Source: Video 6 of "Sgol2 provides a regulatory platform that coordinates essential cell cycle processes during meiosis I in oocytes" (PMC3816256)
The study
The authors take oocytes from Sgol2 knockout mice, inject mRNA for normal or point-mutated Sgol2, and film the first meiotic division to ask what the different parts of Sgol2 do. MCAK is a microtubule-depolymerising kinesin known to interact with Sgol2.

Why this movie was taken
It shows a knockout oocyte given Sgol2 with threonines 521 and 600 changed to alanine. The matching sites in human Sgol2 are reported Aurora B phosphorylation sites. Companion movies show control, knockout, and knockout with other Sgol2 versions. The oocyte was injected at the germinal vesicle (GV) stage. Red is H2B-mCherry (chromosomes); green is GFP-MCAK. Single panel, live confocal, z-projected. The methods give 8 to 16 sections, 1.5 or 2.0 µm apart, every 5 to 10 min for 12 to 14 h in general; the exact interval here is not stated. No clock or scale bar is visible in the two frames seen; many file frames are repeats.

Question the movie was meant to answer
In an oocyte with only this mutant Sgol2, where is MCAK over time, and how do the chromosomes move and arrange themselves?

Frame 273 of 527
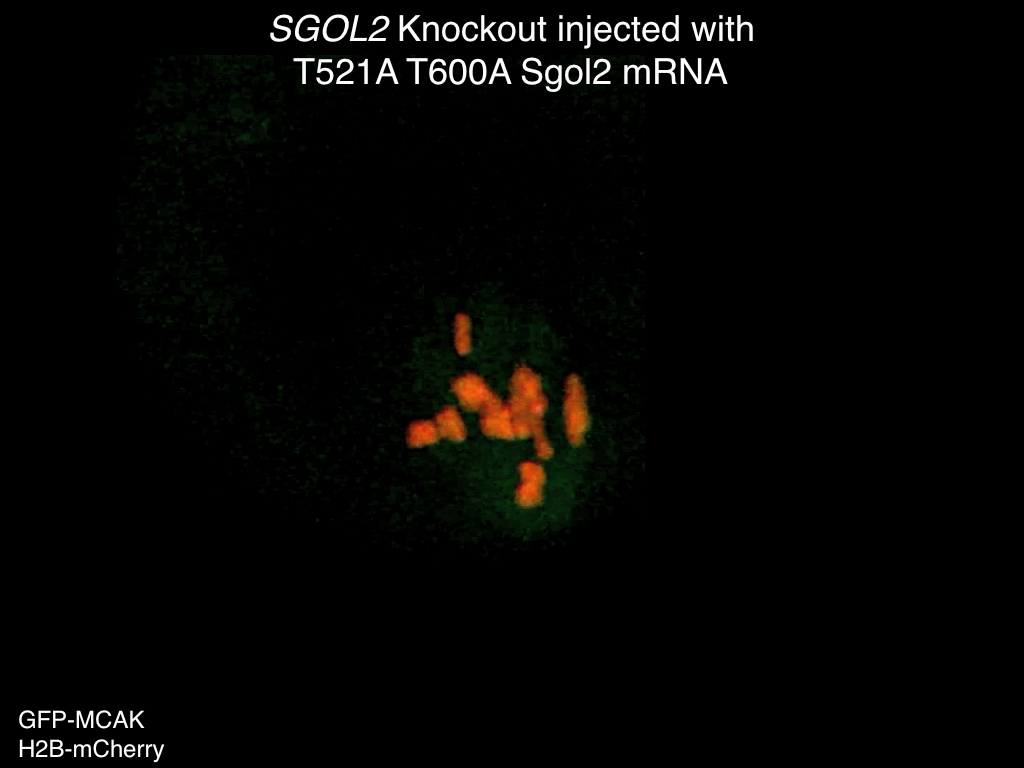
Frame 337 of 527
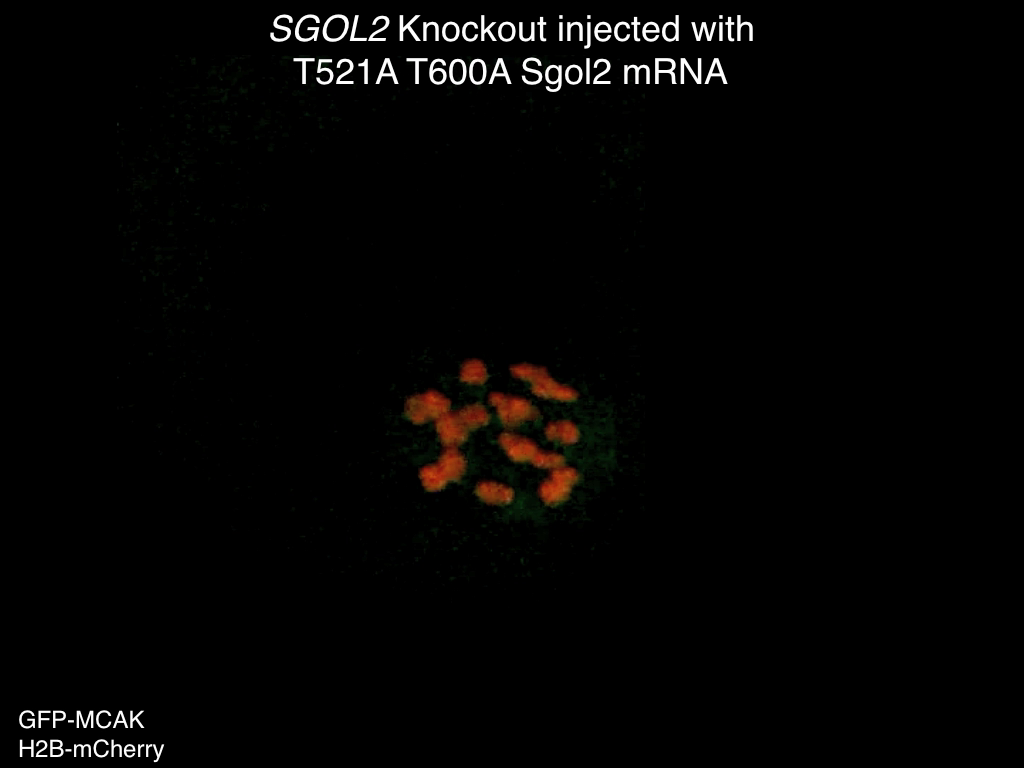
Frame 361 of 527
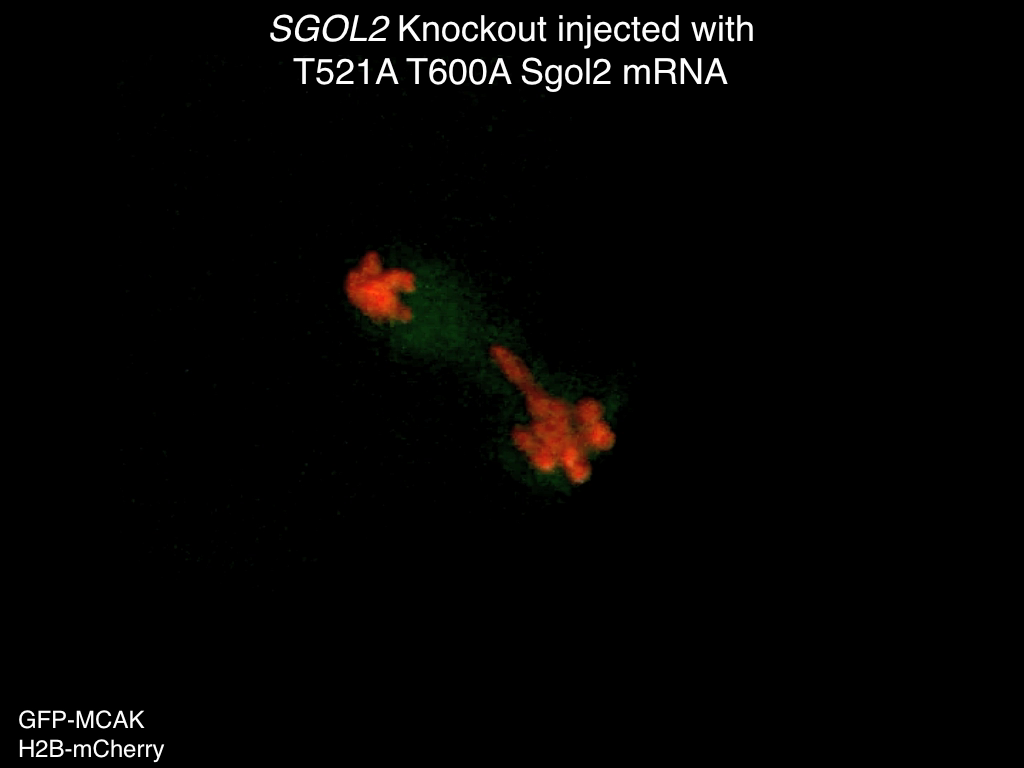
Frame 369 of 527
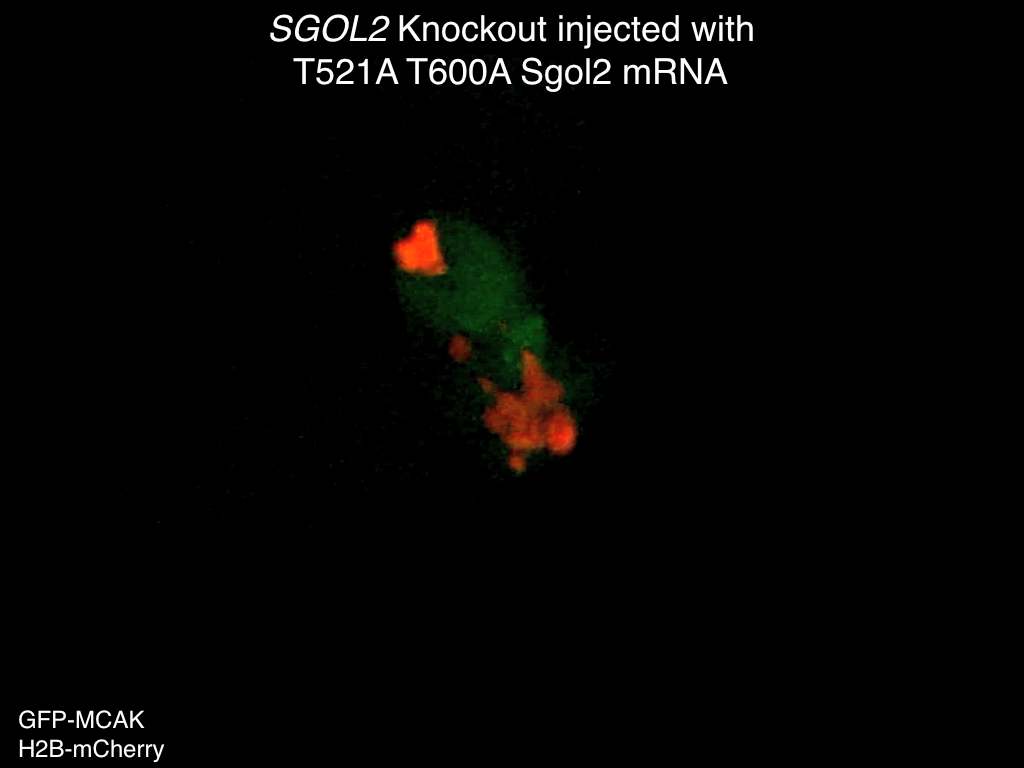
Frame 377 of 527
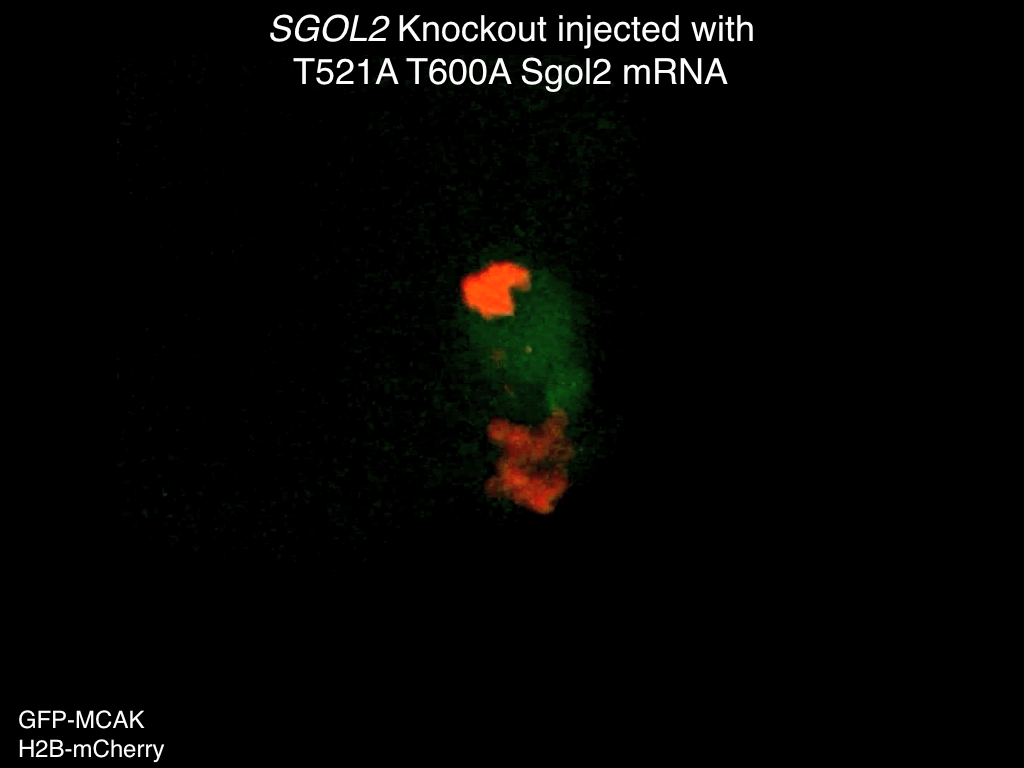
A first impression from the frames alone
Individual bivalents become rod-like under tension without congressing. Frames: bivalents are compact and lumpy at 145-176. From about 220-235 several become thin rods along the line between the MCAK-rich zones. The flank bivalent stays elongated through many imaging steps, and the straggler at 273-293 is a rod although it lies far from the band. Known: the source study links Sgol2-dependent MCAK recruitment to limiting bivalent stretching. Inference: losing centromeric MCAK may leave kinetochores pulling too hard, and a straggler can be under two-sided tension while off-centre. Tension and alignment would then be partly uncoupled, which could explain anaphase starting without a plate. Stretching itself is expected; stretched but unaligned bivalents are the less expected part.

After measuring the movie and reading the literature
Rod-shaped, unaligned chromosomes in a Sgol2-mutant egg cell
In one mutant mouse egg cell a few paired chromosomes look like rods before they line up, and one of them lies near a spindle pole; rods before alignment also occur in the one normal cell filmed, and the paper prints this very cell and already reports stretched, poorly aligned chromosomes.

The test that would decide this finding, locating both kinetochores of the polar rod in 3D, cannot be run here: kinetochores are unlabelled and the images are flat projections. Attachment, tension and any role in anaphase are untested. What follows is about shape and position in one mutant oocyte.

During the first meiotic division, paired homologues (bivalents) are pulled towards opposite poles and stretch as they settle on a plate. The first reader saw rods without a plate and suggested that tension and alignment had come apart.

The shapes are real. A flank rod measures 46-60 by 15-17 px between frames 185 and 217, and one polar rod of 39-43 by 14 px stands alone at three time points. The flank rod is already a rod by 185, earlier than stated, and at 281, 289, 313 and 320 it looks like two bodies end to end.

The interpretation is not needed. In the one control oocyte, many rods lie parallel to the spindle before a plate forms, and about 30% of its isolated objects have aspect ratio above 2. The polar rod is about 2.8 µm long by the bar of Fig. 6, which prints this oocyte at or next to frame 281; that is below the mean inter-kinetochore distances I read from Fig. 5C (control about 3.8, mutant about 4.2 µm), although the two measures differ and tilt could shorten it. A small bivalent, a univalent, or one laid along microtubules from one pole would look the same. The body near the opposite pole is compact, and the knockout has compact polar bodies beside stretched central rods.

Some results go the other way. An isolated polar rod appears in 0 of 3 comparable movies. Elongation falls weakly with distance from the centre in control and knockout but not in this mutant, as uncoupling would predict; however, the wild-type rescue and H150E lack the relation too, and 3 of the mutant's 4 far rods are one chromosome at successive times. With one oocyte per condition this decides nothing.

The paper already covers the biology: stretching instead of a prometaphase belt in the knockout, and for T521A T600A no MCAK recruitment, no reduction of inter-kinetochore distance, compromised alignment, and polar body extrusion without accurate bi-orientation. Fig. 6 shows both rods; Fig. 8B shows attachment errors in over 90% of mutant oocytes. Fig. 5 supplement 1 was left unopened. A weak checkpoint response to a few misaligned bivalents is known.

Verdict: real rods, most likely ordinary, already published.

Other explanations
1. Bi-oriented under two-sided tension while off-centre (first reader). About 10%. For: rod shape, roughly along the spindle, no fall of AR with offset in this oocyte. Against: about 2.8 µm long, no thinned middle, one chromosome in one cell; kinetochores unseen, so neither shown nor refuted.
2. Mono-oriented or laterally attached bivalent, or a univalent, lying along microtubules near a pole. About 50%, within the best explanation. For: polar position, small area and low signal; at least one lateral, merotelic or stretched attachment in over 90% of mutant oocytes (Fig. 8B). Against: no kinetochore label; it may simply be a short chromosome.
3. A bivalent seen edge-on or tilted. About 25%, within the best explanation. For: 2D projection, sections 1.5-2 µm apart, turning axis; shorter at 305. Against: stable shape over three isolated time points.
4. Overlap of two bivalents: likely for the longest flank lengths, unlikely for the thin straggler.

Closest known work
PMC3816256 (source; passages and figures opened): same cell, same stretching without orderly congression, and division without accurate alignment. Left over: tension against position chromosome by chromosome, which this movie cannot supply.
PMC3898714 (passages opened; nearest outside paper): oocyte meiosis I proceeds with rare misaligned bivalents and the checkpoint response to a few is weak. Same anaphase point; no Sgol2 mutant and no stretch-position measure.
PMC10598138 (passages opened): inter-kinetochore distance as bivalent tension, linked to attachment errors; there stretch is reduced, by a tubulin isotype.
PMC5665484, PMC3220673 (search openings only): tension versus checkpoint; a single bivalent reported to inhibit polar body extrusion efficiently, which points the other way from a weak checkpoint.

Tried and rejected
Axial offset against AR in five movies: mutant rho 0.11 (p 0.31, n 84), knockout -0.26 (p 0.02, n 78), control -0.26 (p 0.01, n 98), wild-type rescue 0.09 (p 0.47, n 70), H150E -0.05 (p 0.66, n 82). These are repeated views of few chromosomes in one oocyte each, so p values are too generous and the movies cannot be ranked. Touching chromosomes, often the stretched central ones, drop out, which understates central stretching and could hide a relation. The method does find known rods (control AR up to 4.3). Pixel lengths were not compared across movies because scales differ. The axis fit is poor before about frame 209 in the mutant and unreliable in H150E. Kinetochore spots could not be scored.

